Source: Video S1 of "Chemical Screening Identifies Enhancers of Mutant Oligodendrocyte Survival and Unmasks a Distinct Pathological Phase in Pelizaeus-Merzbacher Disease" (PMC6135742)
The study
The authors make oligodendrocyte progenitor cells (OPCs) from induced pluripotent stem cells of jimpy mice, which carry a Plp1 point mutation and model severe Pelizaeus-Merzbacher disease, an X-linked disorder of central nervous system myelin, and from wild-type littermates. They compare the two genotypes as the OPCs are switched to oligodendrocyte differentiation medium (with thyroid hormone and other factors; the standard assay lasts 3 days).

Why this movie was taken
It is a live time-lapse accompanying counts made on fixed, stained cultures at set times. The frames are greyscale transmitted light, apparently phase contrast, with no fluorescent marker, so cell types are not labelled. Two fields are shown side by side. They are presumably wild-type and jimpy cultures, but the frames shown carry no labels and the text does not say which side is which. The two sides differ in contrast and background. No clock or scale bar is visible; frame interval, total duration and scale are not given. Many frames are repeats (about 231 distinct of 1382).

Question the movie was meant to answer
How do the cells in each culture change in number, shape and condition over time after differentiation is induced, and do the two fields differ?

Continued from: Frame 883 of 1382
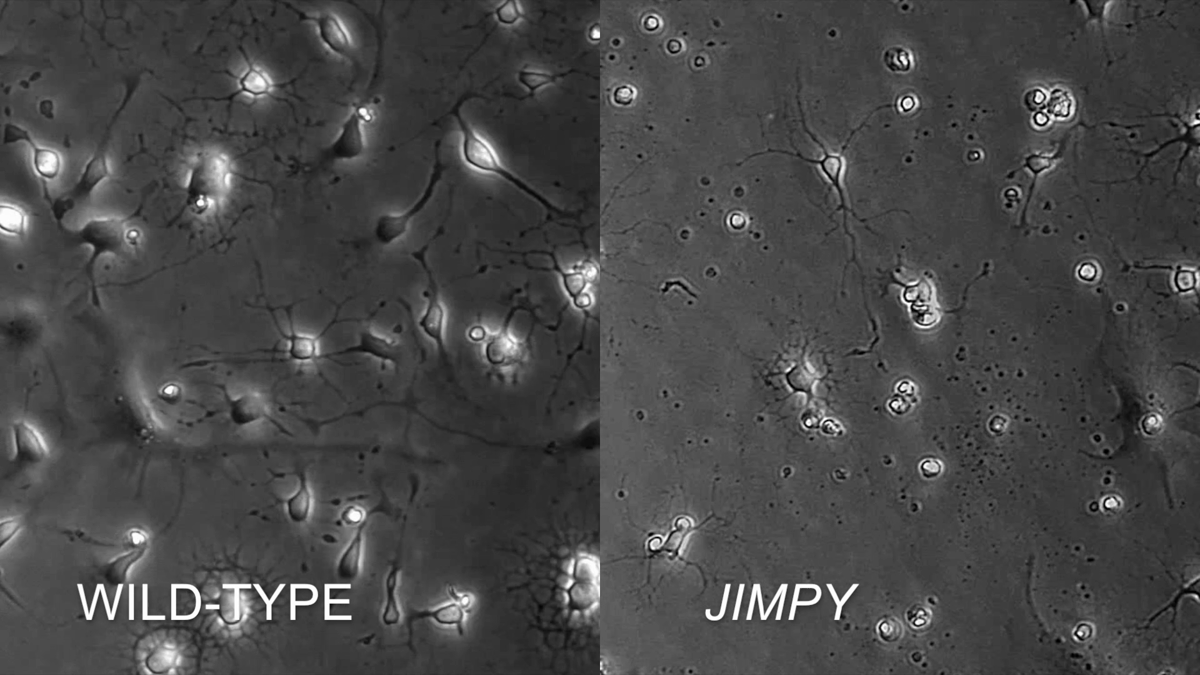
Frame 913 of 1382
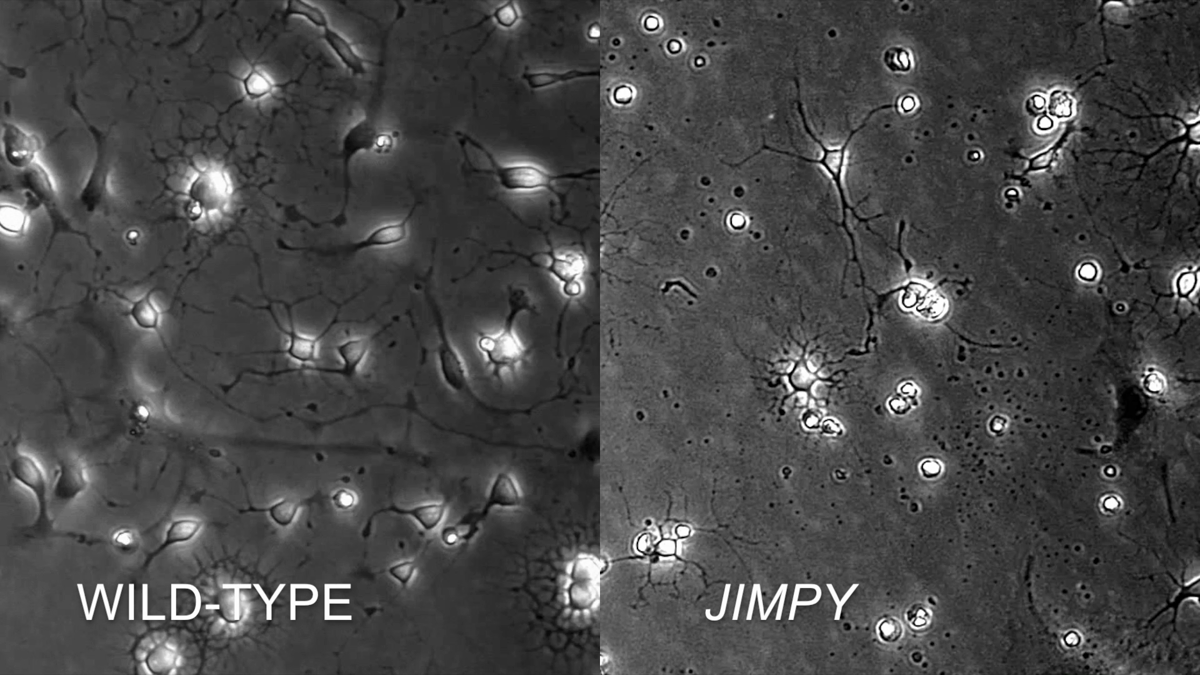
Wild-type cells both divide and die in this interval. Near the upper edge, a cell rounds into a bright sphere late on, then two elongated bodies lie end to end in its place with no corpse, which favours mitosis, although a neighbour could have crawled in. At the left edge, the stalked body left by the collapsed branched cell turns granular by about frame 907 and does not respread, which supports its death.

Other wild-type cells keep searching rather than settling. One quickly slides its body down a long process, pauses with the process stretched behind it, then begins to shorten it. Another moves up toward the large bipolar cell, then reverses and sends a new leading process sideways. The radial cell again stays anchored while its neighbour only swings its processes.

Jimpy shows no clear new death. The central multipolar cell, still carrying corpses, extends branches toward the finely branched cell's long process, so outgrowth continues among survivors. Their bolder arbors partly reflect raised contrast. This is another pause, not evidence of rescue: earlier losses were abrupt.

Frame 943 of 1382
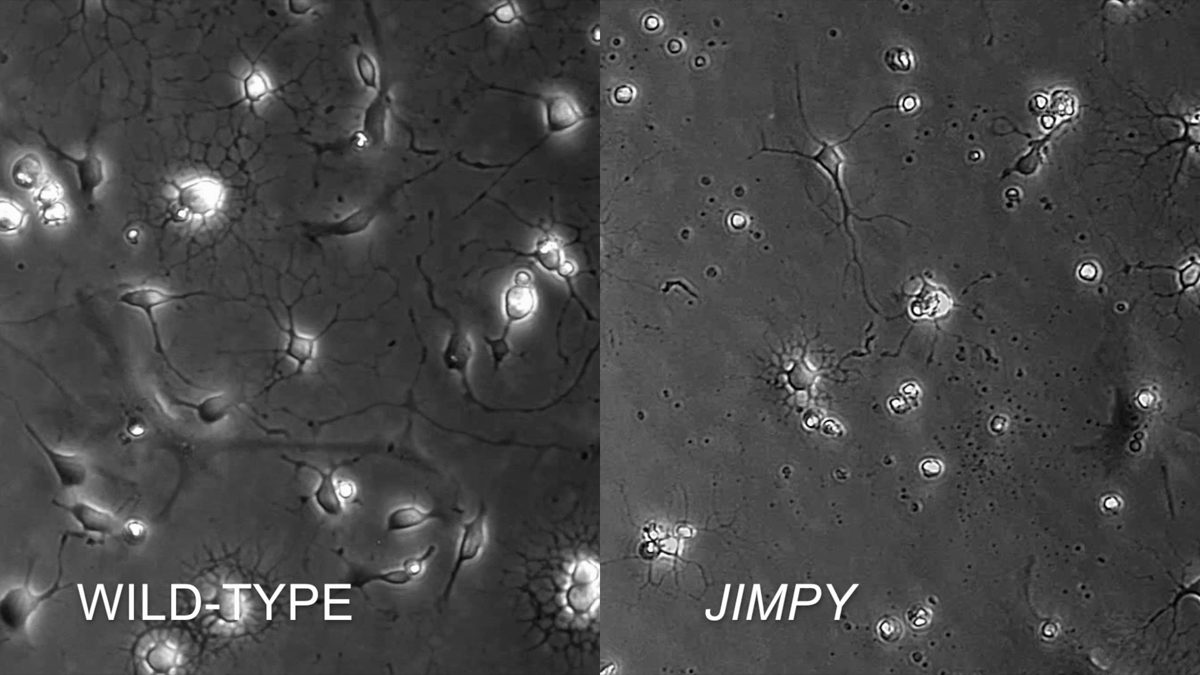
The central multipolar jimpy cell, which was still extending branches at the last note, withdraws them. From about mid-interval it pulls in or loses its main processes and ends as a granular, refractile mass among its attached corpses, with beaded process remnants beside it. This could be early death, or a living cell rounded and hidden under the corpses it carries; transmitted light cannot separate these at this point. The crowned and long-armed jimpy cells survive. The dark, flat cell near the right edge fades to a smear, through death, detachment or thinning.

A wild-type cell divides at the left edge, next to two corpses. It crawls in as an elongated cell, becomes a smooth bright sphere by frame 937 and is a ragged doublet by 943. The older granular corpse and bright sphere beside it make this look like one dying cluster, but sphere-to-doublet within one sampled step fits mitosis better.

The wild-type migrating neighbour slides beneath the anchored radial cell and crawls away while the radial arbor stays largely intact. Contact therefore neither halts one nor dislodges the other. The corpse-bearing cell to the right reverses polarity, replacing its upward process with a downward one tipped by a growth-cone-like foot.

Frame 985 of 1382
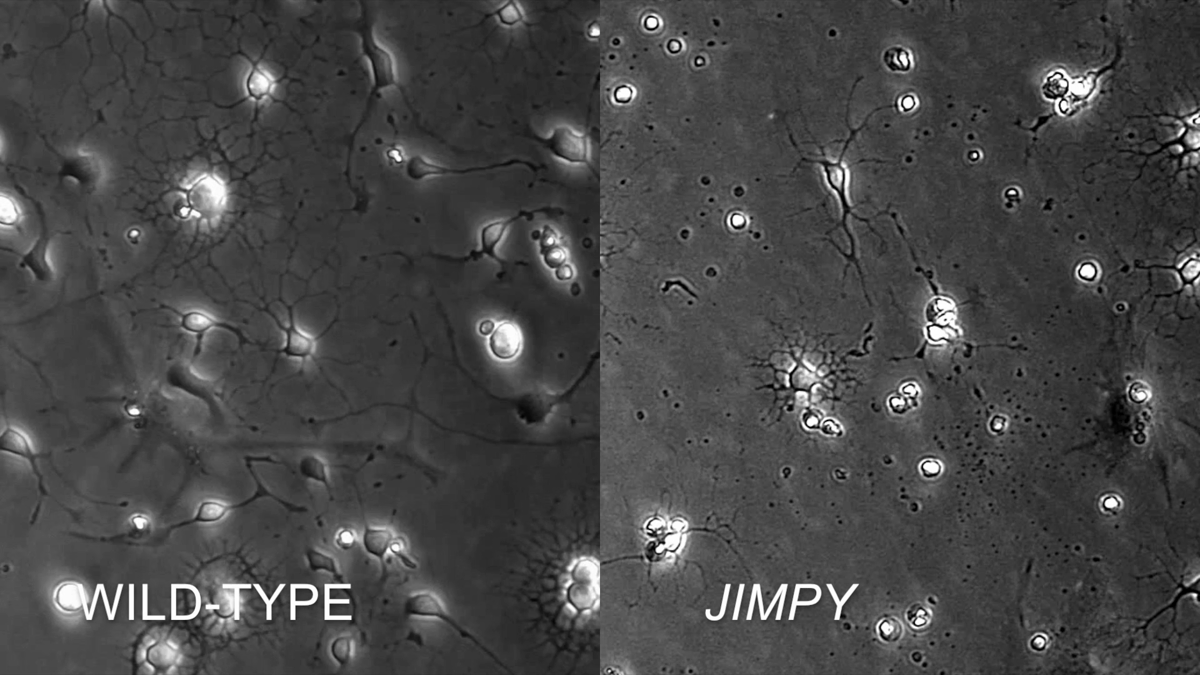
Wild-type progenitors are still cycling. Near the lower centre, a process-bearing cell with a corpse attached draws in its processes and becomes a smooth sphere. Two small cells with short processes then appear on either side of that corpse and separate, which favours mitosis, though crowding leaves their parentage uncertain. At the left edge, the ragged doublet spreads into two elongated cells that move apart, which settles it as a division. Death continues alongside: near the right edge, a bright cell ends as a chain of refractile fragments. Its neighbour loses a stalk-like process and rounds up, with fate unresolved. A large dark cell slides down its long process, while the radial cell stays anchored.

Jimpy shows no clear new death. Processes again radiate from the central corpse-laden mass, so a living cell was still there, and the dark flat cell re-emerges, so thinning better explains its fading. The long-armed cell slides its body down one arm and adds side branches, while another extends processes from beneath its corpse cluster. Mutant survivors therefore still remodel their cytoskeleton, whatever stress they carry.

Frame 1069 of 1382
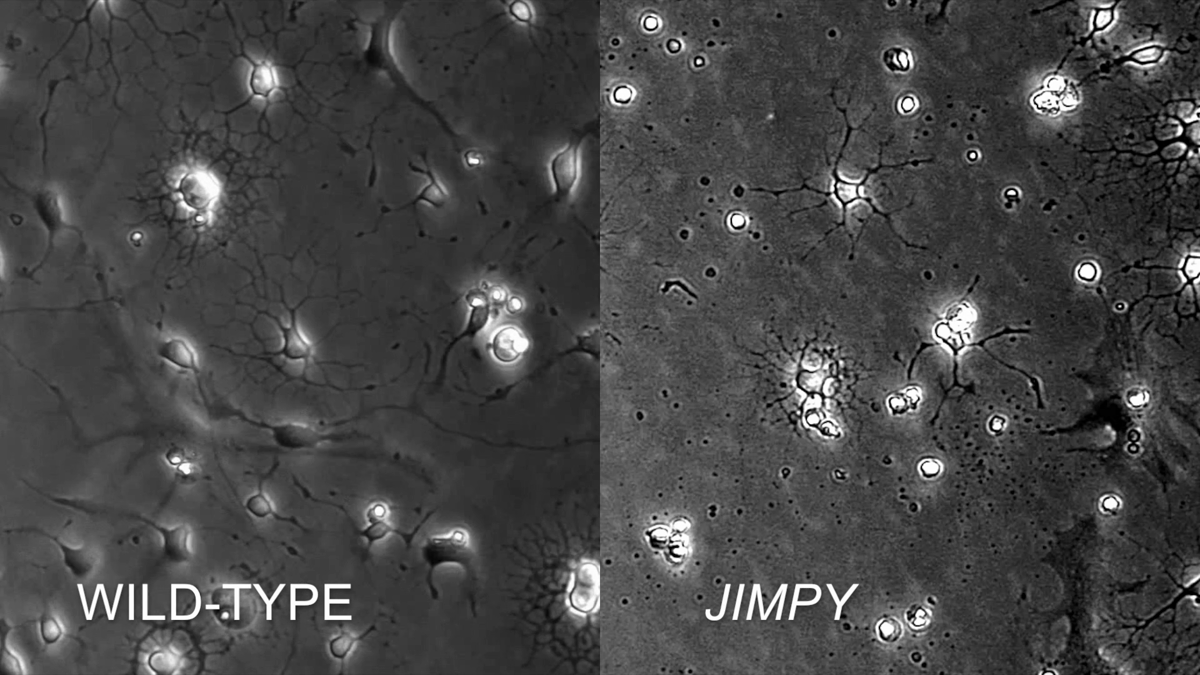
Loss now reaches the settled, lacy wild-type cells I had favoured as stable. Near the lower edge, behind the label, one bright, densely branched cell loses its domed body between about frames 1009 and 1039 and becomes a flat, granular disc with a dark pit and one refractile spot. Degeneration is likely, and here it cannot come from jimpy PLP; late oligodendrocyte death without axonal or trophic support is a plausible cause. A lower-left wild-type sphere becomes a ragged doublet, probably another division. A motile cell drags the chain of fragments into an arc at the large sphere, showing adhesion rather than proven engulfment; that sphere never divides, making death likelier than mitosis. The radial cell stays anchored while a dark neighbour, compact until late, slides past below it.

Jimpy survivors keep remodelling. The long-armed cell pulls in its lower arm and becomes a radial star. Thick, forked processes emerge beneath the central corpse-laden mass. The corpse cluster at the lower left loses its processes by mid-interval, probably through death, though its cell could have crawled away. At the upper right, process-bearing cells appear beside a newly bare cluster, so departure is plausible. The crowned cell's body turns granular late on, from early degeneration or overlying corpses. Large, flat cells spread at the right, possibly astrocyte-like.

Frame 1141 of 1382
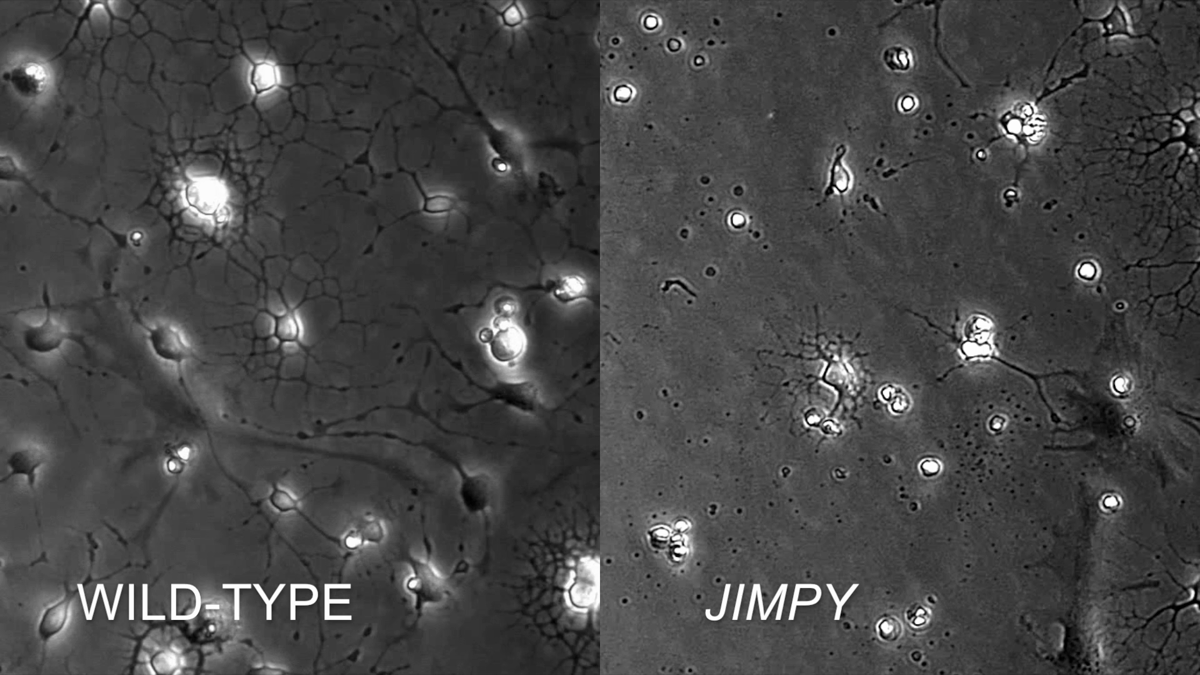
Death in jimpy now takes the long-armed survivor, soon after it had remodelled into a radial star. It trims some processes, then around mid-interval its remaining arbor abruptly breaks into beaded remnants and its body shrinks to a spindle. This fits apoptosis after a long competent phase, with mutant PLP the probable but unmeasured cause. The central corpse-laden cell instead lengthens one forked process until it reaches the dark flat cell, while shortening others. At the upper right, a process-bearing cell carries the corpse cluster inward, so the cluster I called newly bare is attached to a living cell. The crowned cell keeps a thinner fringe around its granular body, so its viability remains uncertain.

In wild-type, the anchored radial cell links its branches into a looped mesh, favouring premyelinating maturation, though membrane sheets cannot be confirmed. Motile neighbours persist: the dark cell slides far along its leading process, and the cell near the upper edge quickly descends its long process to a small corpse.

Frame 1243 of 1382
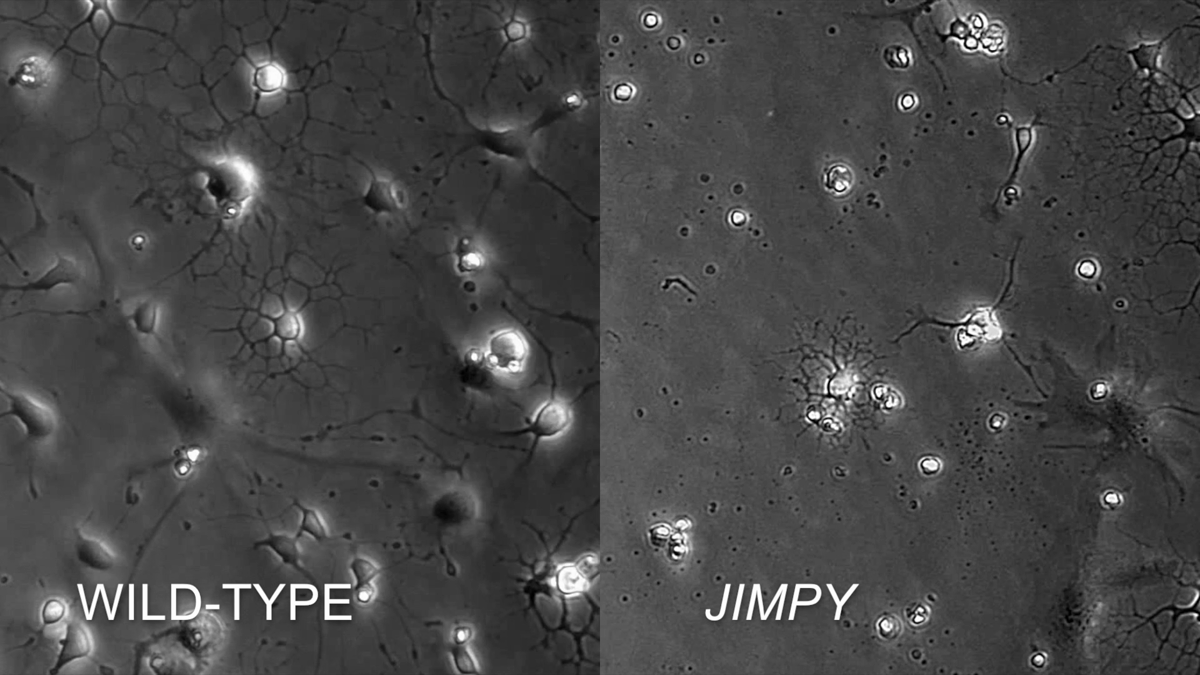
Wild-type progenitors are still cycling this late. A motile cell slides down its process to the small corpse pair, rounds up beside it late in the interval and becomes a smooth bright sphere, then a doublet and two process-bearing cells. A lower, corpse-carrying cell does the same earlier: sphere at frame 1171, ragged doublet at 1177, then two cells moving apart.

Maturation is not secure. The remaining lacy wild-type cell at the lower edge loses its bright domed body within one sampled step, between frames 1207 and 1213, and stays flat and granular. From about the same time the large crowned cell's mesh comes apart, and its body becomes a pitted crescent. Both look like degeneration of elaborated cells, though no marker confirms it. The lacy cell at the right edge coarsens its mesh into a few large loops but keeps its body. The radial cell stays anchored.

In jimpy, the long-armed cell's spindle rounds into a granular sphere, supporting its death. The crowned cell keeps a fine arbor around a more distinct body, which weakens my suspicion that it was degenerating. The central corpse-laden cell withdraws its forked process, then grows new ones in other directions. At the upper right, the corpse cluster moves away late and a slender living cell remains near its former position, so several cells may have shared that cluster.

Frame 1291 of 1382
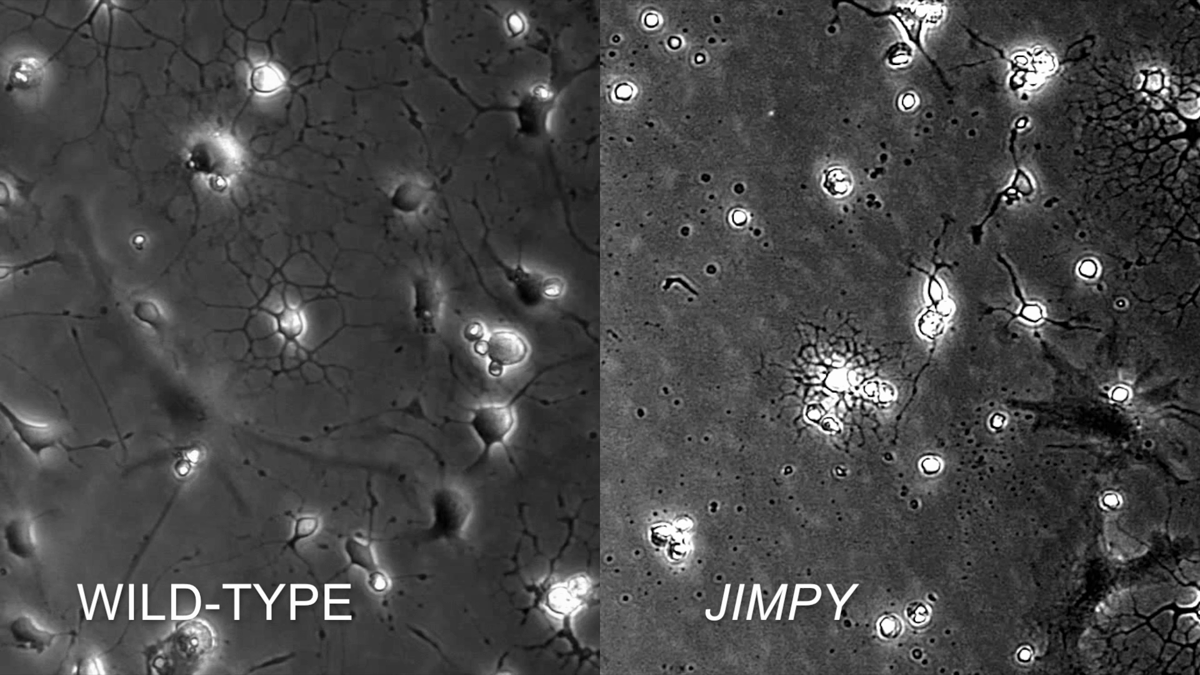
A jimpy progenitor probably divides, so the mutant culture still contains cycling cells. The central corpse-laden cell quickly withdraws all three forked processes and rounds up among its corpses. Two process-bearing cells then appear close together and separate. One keeps the corpses, grows long processes up and down, and begins sliding its body away from them; the other becomes a small four-armed star. Retraction, rounding and paired re-outgrowth favour mitosis, although a second cell hidden in the cluster could simply have left it. If so, this cell probably survived as an immature progenitor with little mutant PLP, and its retraction around frame 943, after which processes returned, shows how easily a living cell under corpses can look dead.

The finely branched jimpy cells, including the crowned one, persist with no clear new death; raised contrast exaggerates their arbors. The slender upper cell slides past a small corpse, while processes again radiate from the upper-right cluster.

Wild-type cells keep migrating around the anchored radial cell, whose looped mesh remains intact, while the large crowned cell stays pitted and does not rebuild its dense mesh.

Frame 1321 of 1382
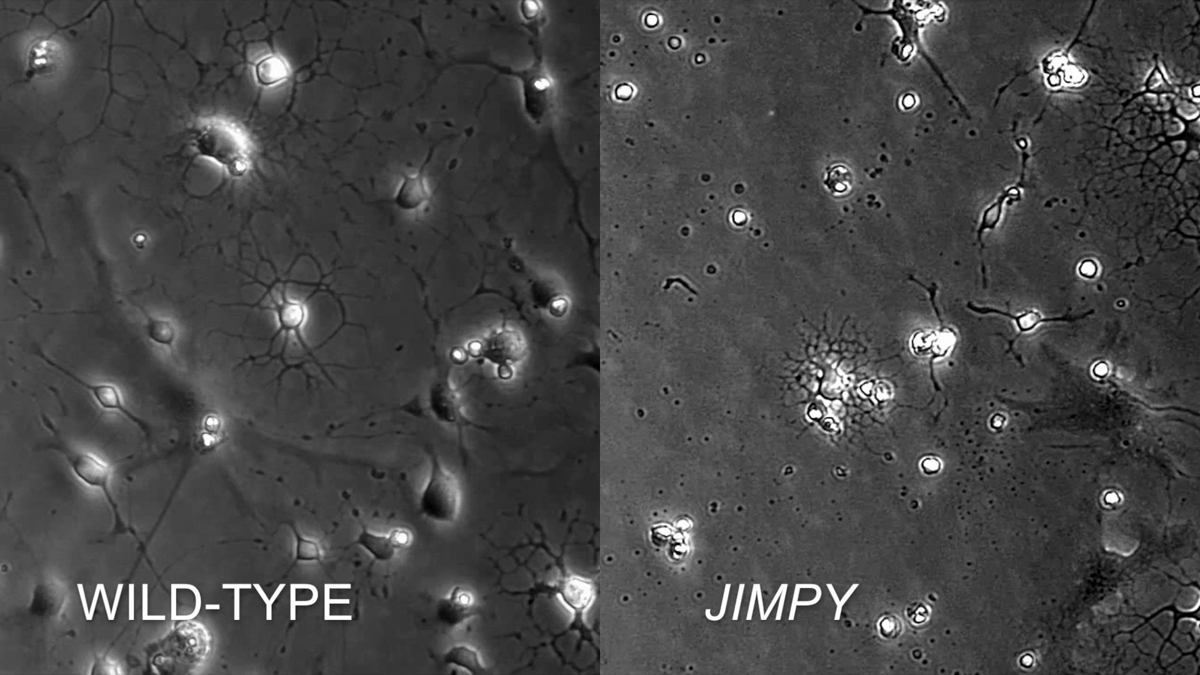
Both presumed jimpy daughters stay alive and change polarity, which supports survival as motile, immature cells, though it does not settle whether they came from a division. The one that seemed to be sliding off its corpses instead draws back among them by mid-interval, shortening its long lower process while keeping arms above and below, so the departure I described was temporary. The star reaches an arm toward it, withdraws that arm, then becomes mainly bipolar. The slender upper cell swings aside and back while tethered to small corpses, probing with little net travel. The crowned cell keeps its fine arbor, and no new death is clear.

In wild-type, two bipolar cells move in from the left side, probably by migration, though a recent division is possible. The anchored radial cell keeps its place but opens and lengthens its lower loops, so its mesh is still being remodelled. The large sphere turns granular, further favouring death over mitosis.

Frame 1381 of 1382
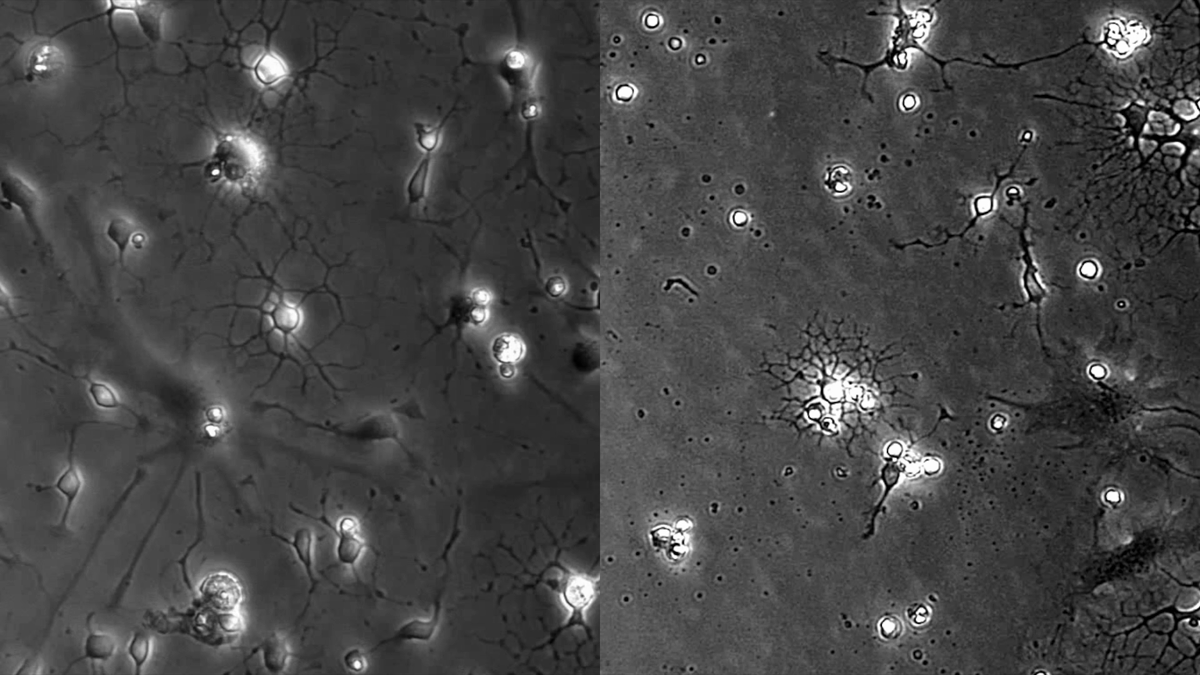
Wild-type progenitors divide again, three nearly together, so proliferation continues to the end. Early on, the lower-left bipolar cell, the large dark cell at lower right and a cell at the lower edge become smooth, bright spheres. The dark cell quickly gives way to two cells that move apart, one spreading long processes sideways. The lower-left sphere lasts a little longer, then two spread cells lie side by side in its place, and the lower-edge sphere becomes a ragged doublet, so mitosis is the best reading for all three. In the last frames a bipolar cell toward the upper right also becomes a bright doublet, then two joined cells. The radial cell stays anchored with its looped mesh intact, as expected if it has left the cycle.

In jimpy, both presumed daughters survive. One extends a long lower process, then slides down toward the crowned cell, carrying its corpses with it. The star swings upright and sends a process to the slender cell, which shifts aside. The crowned cell keeps its arbor, and no new death is clear. The field thus ends with elaborate and motile survivors among many corpses, consistent with loss of differentiating cells that few divisions replace, rather than a general block on outgrowth, although mutant PLP toxicity remains unmeasured.

